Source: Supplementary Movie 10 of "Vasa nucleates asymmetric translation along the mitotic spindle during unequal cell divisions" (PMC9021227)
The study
The authors manipulate Vasa, an RNA helicase found on the mitotic spindle, in living Strongylocentrotus purpuratus embryos and test its part in local protein synthesis and cell fate. One tool is optogenetic: blue light makes a LOV tag on Vasa bind ePDZ fused to Lifeact, an actin-binding domain.

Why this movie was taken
It is the control for that experiment. The embryo carries Vasa-mCherry without the LOV tag (magenta), Lifeact-ePDZ (not coloured) and GFP-β-catenin (green), used as a polarity marker. In this experiment embryos were given a 488 nm pulse at the 8-16-cell stage and lightly squashed to hold them still. Single panel, opening with a title card; 2D projection of about 50 slices 1 µm apart, every 15 min, from the 16-cell stage to the morula. A clock is printed at lower left and reads 4 h 45 min in the last frame. No scale bar seen in the frames checked; the embryo's orientation is not labelled.

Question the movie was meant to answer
Where is GFP-β-catenin in the embryo over time when Vasa lacks the light-sensitive tag?

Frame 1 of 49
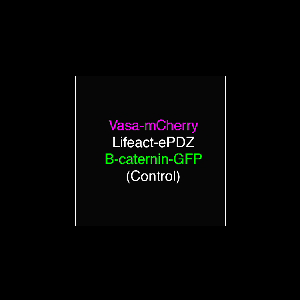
The sea urchin embryo sets up its main body axis during cleavage. By the 16-cell stage it normally has eight mesomeres in the animal half, four large macromeres and, at the vegetal pole, four small micromeres, which become skeletogenic cells and small micromeres and signal to their neighbours. From other work, β-catenin is degraded in animal cells through GSK3-dependent phosphorylation, but Dishevelled activity protects it vegetally, so it enters micromere and then macromere-lineage nuclei and, with TCF, turns on endomesoderm genes. A separate pool binds cadherin at cell contacts, so GFP-β-catenin at cell borders need not mean active signalling. Vasa, an RNA helicase, gathers on mitotic spindles and becomes enriched in the micromere lineage, where it is thought to promote local translation.

The experiment asks whether misplacing Vasa disturbs this polarity. Here Vasa-mCherry lacks LOV, so blue light should not tether it to Lifeact-ePDZ on cortical actin. The control therefore tests whether light, squashing and the expressed proteins alone leave β-catenin normally placed.

This frame is only a title card naming the constructs and the control, so no embryo is visible and the starting cell stage, Vasa distribution and β-catenin polarity cannot yet be judged.

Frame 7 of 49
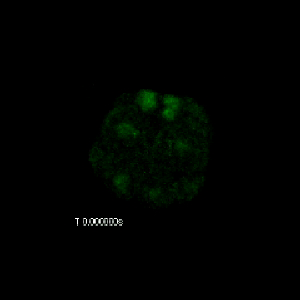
The embryo already distributes β-catenin unevenly at the start of the recording. GFP-β-catenin is strongest in a cluster of three compact bodies at one edge, while the rest of the embryo holds only a faint haze and several dimmer patches. The largest body may be two that overlap in the projection. The cluster is probably the micromeres, or their nuclei, which would make that edge the vegetal pole. Its compactness and position fit, but no cell outlines or DNA marker confirm it.

The dimmer patches, one per region of the embryo and about the size of nuclei, probably show weaker nuclear β-catenin in larger blastomeres, including some on the far side. That would be a graded bias rather than an on/off difference. In other work β-catenin fused to GFP first enters the nuclei of all blastomeres and is then lost at the animal end, although the embryo's own β-catenin is not seen in animal nuclei (PMC8034878), so these patches probably hold tagged protein that animal cells have not yet cleared. Cell contacts show little signal, so a cadherin-bound pool is not evident yet. Only the β-catenin channel is shown here, so Vasa cannot be compared.

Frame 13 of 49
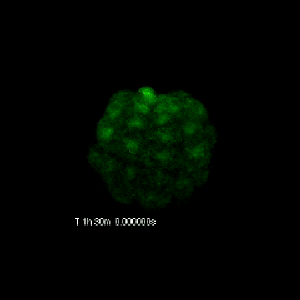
The larger blastomeres go through two nearly synchronous divisions, and β-catenin leaves and re-enters their nuclei each time. GFP-β-catenin spreads into a cell-wide haze at 30 min and again at 1 h 15 min, probably as nuclear envelopes break down at mitosis. It then regathers in more numerous nuclear patches at 45 min and 1 h 30 min. This supports reading the patches as nuclei and gives a cycle of about 45 min.

The bright cluster keeps its signal through the first haze, and compact bodies are clear in it at 45 min, when the other cells have just re-formed nuclei. At 1 h 15 min its β-catenin spreads into one continuous bright band. This fits micromeres dividing later than the other cells, as known from normal embryos.

The polarity also broadens: by 1 h 30 min nuclei over roughly the half nearest the cluster are clearly labelled, while those opposite are faint, although they were visible at 1 h. The labelled nuclei lie in the tiers expected of macromere descendants, so stabilisation in these cells and clearance in mesomere descendants probably explain the difference. Brightness rises overall, perhaps from continued translation of injected mRNA, so the contrast between regions is the more reliable evidence. So far the control embryo divides and keeps its β-catenin polarity.

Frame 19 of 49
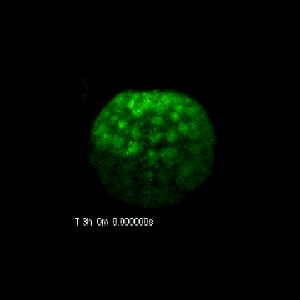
The β-catenin polarity sharpens into two domains as the embryo passes through another division. Nuclei enlarge and refill until 2 h, when the animal-side ones are again visible but dim, so their faintness at 1 h 30 min partly reflected incomplete re-import after mitosis. At 2 h 15 min GFP-β-catenin disperses through the cells. By 2 h 30 min it has returned to smaller, often paired nuclei on the presumed vegetal side, but hardly to those opposite. Since every nucleus had to reload, this difference probably reflects continued degradation in animal cells and protection vegetally. Total signal supports this: from 2 h to 3 h the vegetal cap brightens by about a fifth while the animal third dims by about a fifth, taking their ratio from about 3 to nearly 5. A uniform change in brightness could not do that.

Several nuclei at the boundary give rise to side-by-side pairs in which both daughters are labelled, so the state persists through division, probably in macromere descendants. The hazes are now about 60 min apart, suggesting a lengthening cycle, though sampling is only every 15 min. By 2 h 45 min the bright polar cluster no longer protrudes and merges with its neighbours' signal, perhaps as adhesion draws the cells together. The control's polarity is thus strengthening.

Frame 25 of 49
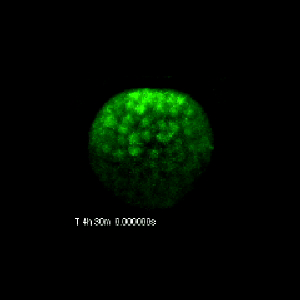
The vegetal cells complete another division and keep their β-catenin, while the animal side has almost none left in its nuclei. At 3 h 15 min mid-embryo nuclei are large and distinct. GFP-β-catenin disperses widely at 3 h 30 min, smaller nuclei begin to regather it by 3 h 45 min, and they are more numerous at 4 h to 4 h 15 min. The hazes are now about 75 min apart, supporting a lengthening cycle within the limits of 15 min sampling.

Synchrony is also loosening. After earlier hazes the contrast between nuclei and cytoplasm rebounded clearly within 15 to 30 min; now it stays low through 4 h 15 min and recovers only at 4 h 30 min, as expected if cells divide at different times, although smaller nuclei also lower it. One patch near the middle is still larger than neighbouring nuclei at 3 h 45 min, turns diffuse at 4 h to 4 h 15 min and is replaced by an arc of small nuclei at 4 h 30 min, probably cells dividing late.

The presumed vegetal cap stays bright through the 3 h 30 min haze and is brighter still by 4 h 15 min, probably through local stabilisation as its nuclei crowd together. The animal third keeps dimming, apart from a broad faint patch at 3 h 15 min, and no animal nuclei return clearly, consistent with continued degradation there. The cap is about six times as bright as the animal third at 3 h 15 min and about nine times at 4 h 30 min. Without the LOV tag, polarity remains stable.

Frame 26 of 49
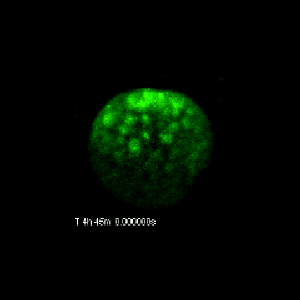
The mid-embryo cells keep concentrating β-catenin in their nuclei, and the polarity holds. At 4 h 45 min, 75 min after the last embryo-wide haze, no new one has appeared. Several mid-embryo nuclei instead become compact and brighter with GFP-β-catenin, and their contrast against the cytoplasm is the highest since the 3 h 30 min haze, as expected from continued import in interphase. Others nearby have faded or can no longer be separated. The earlier arc now appears as about two distinct patches, and two stacked nuclei beside it are replaced by one larger patch. Nuclei do not normally fuse at this stage, so nuclei have probably shifted and now overlap in the projection, although a few cells could have entered mitosis and released their β-catenin.

In the presumed vegetal cap, individual nuclei blur into a broad, still bright band. Crowding or nuclear envelope breakdown could explain this, and a 15 min interval cannot separate them. The opposite side remains almost unlabelled apart from a faint patch or two near the boundary, and the cap is about eight times as bright as the animal third. Through the morula stage this control embryo keeps β-catenin concentrated at one pole.

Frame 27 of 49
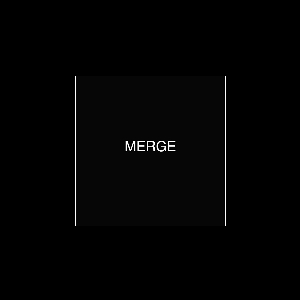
No embryo is visible here. A card reading "MERGE" ends the β-catenin-only sequence, so the cells' last observed state is still 4 h 45 min, with GFP-β-catenin concentrated at the presumed vegetal pole.

The merged view, probably of the same embryo from the start, should add Vasa-mCherry and test readings that β-catenin alone left open. If the cell-wide hazes are mitoses, Vasa should gather on spindles as β-catenin leaves the nuclei, since other work places Vasa there. If the early bright cluster is the micromeres, Vasa should also become enriched in it, giving an independent sign of the vegetal pole. Because this Vasa lacks LOV, blue light should not recruit it to actin at the cell cortex through Lifeact-ePDZ. Vasa staying off the cortex while β-catenin remains polarised would support this embryo as a control, although it would not show that Vasa causes the polarity.

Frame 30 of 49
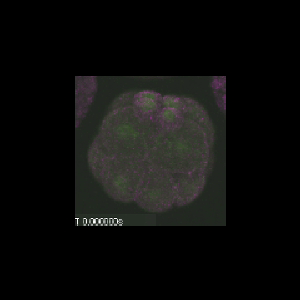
The merged view returns to time zero and shows that the embryo's β-catenin-rich pole is also its Vasa-rich pole. Three or four small cells at one edge carry more Vasa-mCherry than the much larger cells beneath them, roughly twice as much at their brightest, and their size and position identify them as micromeres, so that edge is very probably vegetal. GFP-β-catenin fills a rounded, probably nuclear centre in these cells, with Vasa mostly around it.

The larger blastomeres, including the bulging cells opposite that are probably mesomeres, have dim nuclear β-catenin and sparse, grainy Vasa. No spindle-like Vasa is visible, which fits cells in interphase. Faint Vasa does trace some cell edges, but without LOV this is more likely peripheral cytoplasm or overlapping cells in the projection than light-driven recruitment to actin. Vasa and β-catenin sharing the micromeres fits normal patterning, but does not show that one controls the other.

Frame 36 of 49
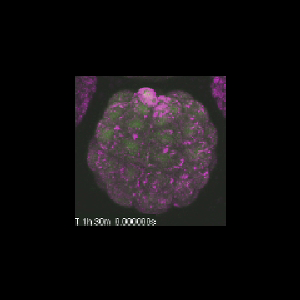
The larger blastomeres cycle Vasa and β-catenin in opposition, which strongly supports reading the β-catenin hazes as mitoses. At 30 min and 1 h 15 min, Vasa-mCherry gathers in rounded clouds where GFP-β-catenin has left the nuclei, probably on spindles. Cells also round up and a gap opens between them at 30 min, closing by 45 min. After each division the Vasa clouds disperse and β-catenin refills daughter nuclei, mostly vegetally by 1 h 30 min. A compact Vasa spot beside one vegetal nucleus at 45 min is still near the same place at 1 h 30 min, through the intervening mitosis, so it is more likely a stable aggregate than a spindle remnant. A second spot lies between nuclei on the other side.

The micromeres lack such clouds at 30 min, supporting their separate timing. Their Vasa climbs to about three times the level in the rest of the embryo by 1 h. At 1 h 15 min β-catenin fills these Vasa-rich cells instead of only their centres, probably because micromeres are now in mitosis. By 1 h 30 min the richest cells lie outermost, above Vasa-poorer cells with β-catenin nuclei. This probably reflects unequal division into small and large micromeres, although the division itself is not resolved.

Vasa grains increase throughout the embryo and in neighbouring embryos, consistent with continued synthesis from injected mRNA. Some line cell edges, but no continuous cortical coat forms, as expected without LOV.

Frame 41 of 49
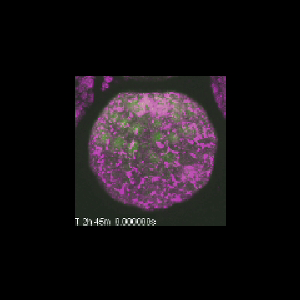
The embryo completes another division, and Vasa now shows that animal cells take part in it. β-catenin fills enlarging nuclei until 2 h; at 2 h 15 min rounded Vasa clouds replace them on both sides of the embryo, probably marking spindles. By 2 h 30 min most clouds have gone and smaller, often paired β-catenin nuclei reappear vegetally. Animal cells divide too but barely regain nuclear β-catenin, which fits its degradation there. A broad Vasa patch remains in one animal region at 2 h 30 and 2 h 45 min, with faint β-catenin in the same place. It could be a late-dividing cell, but both proteins lying there together makes one cell that keeps more of each, or cells stacked in the projection, at least as likely.

The embryo's outline becomes lobed around mitosis, then smooths as cells probably re-adhere. The micromere descendants still protrude, with a cleft beside them, at 2 h 30 min. By 2 h 45 min they are drawn flush, forming a continuous vegetal cap rich in both proteins.

Vasa grains enlarge into patches along many cell edges, so peripheral Vasa alone cannot demonstrate LOV-driven recruitment. One bright Vasa spot near the middle keeps nearly the same place from 1 h 30 to 2 h 45 min, through the 2 h 15 min mitosis, which points to a stable aggregate.

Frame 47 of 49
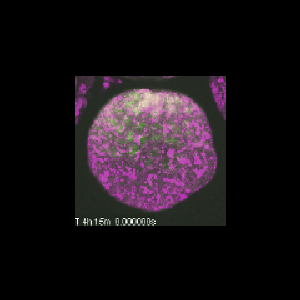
The control embryo completes another division without losing its vegetal concentration of β-catenin and Vasa. β-catenin fills distinct mid-embryo nuclei until 3 h 15 min, spreads through the cells at 3 h 30 min, and is back in small nuclei by 3 h 45 min. Vasa does not mark this division clearly: a few pale mid-embryo clouds at 3 h 30 min could be spindles, but Vasa shows no embryo-wide gathering like that at 2 h 15 min. Smaller cells, abundant grains and looser synchrony could all hide it. The starker Vasa grains at 3 h 15 min come from a change in display contrast and do not report a biological change.

β-catenin rises within the Vasa-rich vegetal cap, so the two overlap more strongly by 4 h 15 min, probably through continued stabilisation there. Their gradients differ greatly, however: the cap holds about five to eight times as much β-catenin as the animal third, but only about one and a half times as much Vasa. Animal cells keep grainy Vasa but almost no nuclear β-catenin, so Vasa's presence alone does not predict β-catenin accumulation.

The broad animal Vasa patch lasts until at least 3 h 15 min, too long for a single late division. A large Vasa clump near the boundary persists from 3 h 30 to 4 h 15 min, consistent with a stable aggregate; no continuous cortical coat forms.

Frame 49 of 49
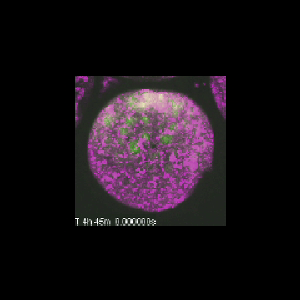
The control embryo reaches the morula with β-catenin still concentrated at its Vasa-rich vegetal cap, where the two signals overlap most strongly. In the mid-embryo, GFP-β-catenin gathers into fewer but brighter nuclei by 4 h 45 min, consistent with import during interphase. No clear Vasa clouds replace the nuclei that fade, so nuclear shifting and overlap in the projection are likelier than mitosis, though small spindles could be hidden among the grains.

On one animal-side flank, bulging cells draw inward at 4 h 30 min, leaving a step in the outline, while separate Vasa clumps give way to a broad patch by 4 h 45 min. Cell rearrangement probably stacks or merges the clumps, although a dividing cell remains possible.

Animal cells keep Vasa grains but have little nuclear β-catenin, and no continuous cortical Vasa coat appears. Thus β-catenin polarity survives the control conditions in this embryo; testing the effect of Vasa recruitment requires the LOV-tagged embryos.

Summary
This control embryo cleaves repeatedly while confining β-catenin to its presumed vegetal half. At time zero, small cells at one edge, very probably micromeres, hold the most GFP-β-catenin and Vasa-mCherry, while larger blastomeres have dimmer nuclear β-catenin.

The larger cells divide nearly together at about 30 min, 1 h 15 min and 2 h 15 min, and less synchronously around 3 h 30 min. β-catenin leaves their nuclei each time, and Vasa forms rounded clouds, probably on spindles, in the first three rounds but not clearly in the fourth. Micromeres divide out of step, probably around 1 h 15 min, and their descendants are drawn into a smooth cap by 2 h 45 min.

Each time nuclei re-form, β-catenin returns mainly vegetally, over the region expected of micromere and macromere descendants. Animal nuclei are still labelled at 1 h, dim at 2 h and almost empty from 2 h 30 min. In other work β-catenin fused to GFP likewise enters all nuclei first and is then lost at the animal end, with GSK3 implicated (PMC8034878), while Dishevelled is thought to protect it vegetally (PMC11661853); this probably explains the sharpening, though neither was tested here. By 4 h 45 min the morula has a cap rich in both proteins, with labelled mid-embryo nuclei below.

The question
Without the LOV tag, GFP-β-catenin stays polarised throughout. It is brightest in the presumed micromeres at time zero (frames 7 and 30), in nuclei across the nearer half by 1 h 30 min (frames 13 and 36), and in the vegetal cap and mid-embryo nuclei at 3 h and 4 h 45 min (frames 19, 26 and 49). The cap is about two to three times as bright as the animal third in the first hour and about eight times at the end. The animal third itself dims by about two fifths between 2 h and 4 h 45 min while the cap brightens, so a uniform change in brightness cannot explain the gradient. The Vasa gradient is much shallower, about one and a half times in most frames, and does not steepen.

The movie answers clearly for this embryo at the scale of regions, but only partly for cell fate. The vegetal pole is inferred from cell size and Vasa, projection overlaps nuclei, and this is one embryo. It cannot show what recruiting Vasa does. In the companion movie of one LOV-tagged embryo (Supplementary Movie 11), β-catenin patches are scattered and the quarter nearest the small cells stays only 1.1 to 1.4 times as bright as the opposite quarter; the same comparison here rises from about 2 to 9. That difference fits an effect of Vasa recruitment, but two embryos seen in different orientations cannot establish it.

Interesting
1. The cell cycle appears to lengthen: successive β-catenin hazes are about 45, 60 and 75 min apart, and after the last one nuclear contrast takes about an hour to recover, as if divisions were spread out. This could reflect cycle remodelling as nuclei multiply relative to cytoplasm, or stress from light and squashing. Confidence is moderate for lost synchrony and lower for lengthening, since each interval is uncertain by about 15 min. Imaging a histone marker every 1–2 min in squashed and free embryos would test it.

2. Cells near the boundary seem to pass their β-catenin state to both daughters, as side-by-side labelled pairs show at 2 h 30 min, although the protein disperses at mitosis. Upstream protection may be inherited, or neighbours may renew it. Confidence is moderate. Lineage tracking with membrane and DNA markers, combined with micromere removal or Wnt inhibition after a division, could separate these.

3. Vasa grains grow into patches, many along cell edges, and some clumps persist through mitosis, one from 45 min to beyond 1 h 15 min and another from 1 h 30 to 2 h 45 min. They could be overexpression aggregates or regulated granules; Vasa forms granules with the germline protein TDRD7 on spindles in this species (PMC12925329). Persistence is fairly certain, identity is not. Lower mRNA doses, endogenous Vasa staining, FRAP and RNA or nascent-protein labelling would help, and would show how far edge Vasa complicates the LOV comparison.

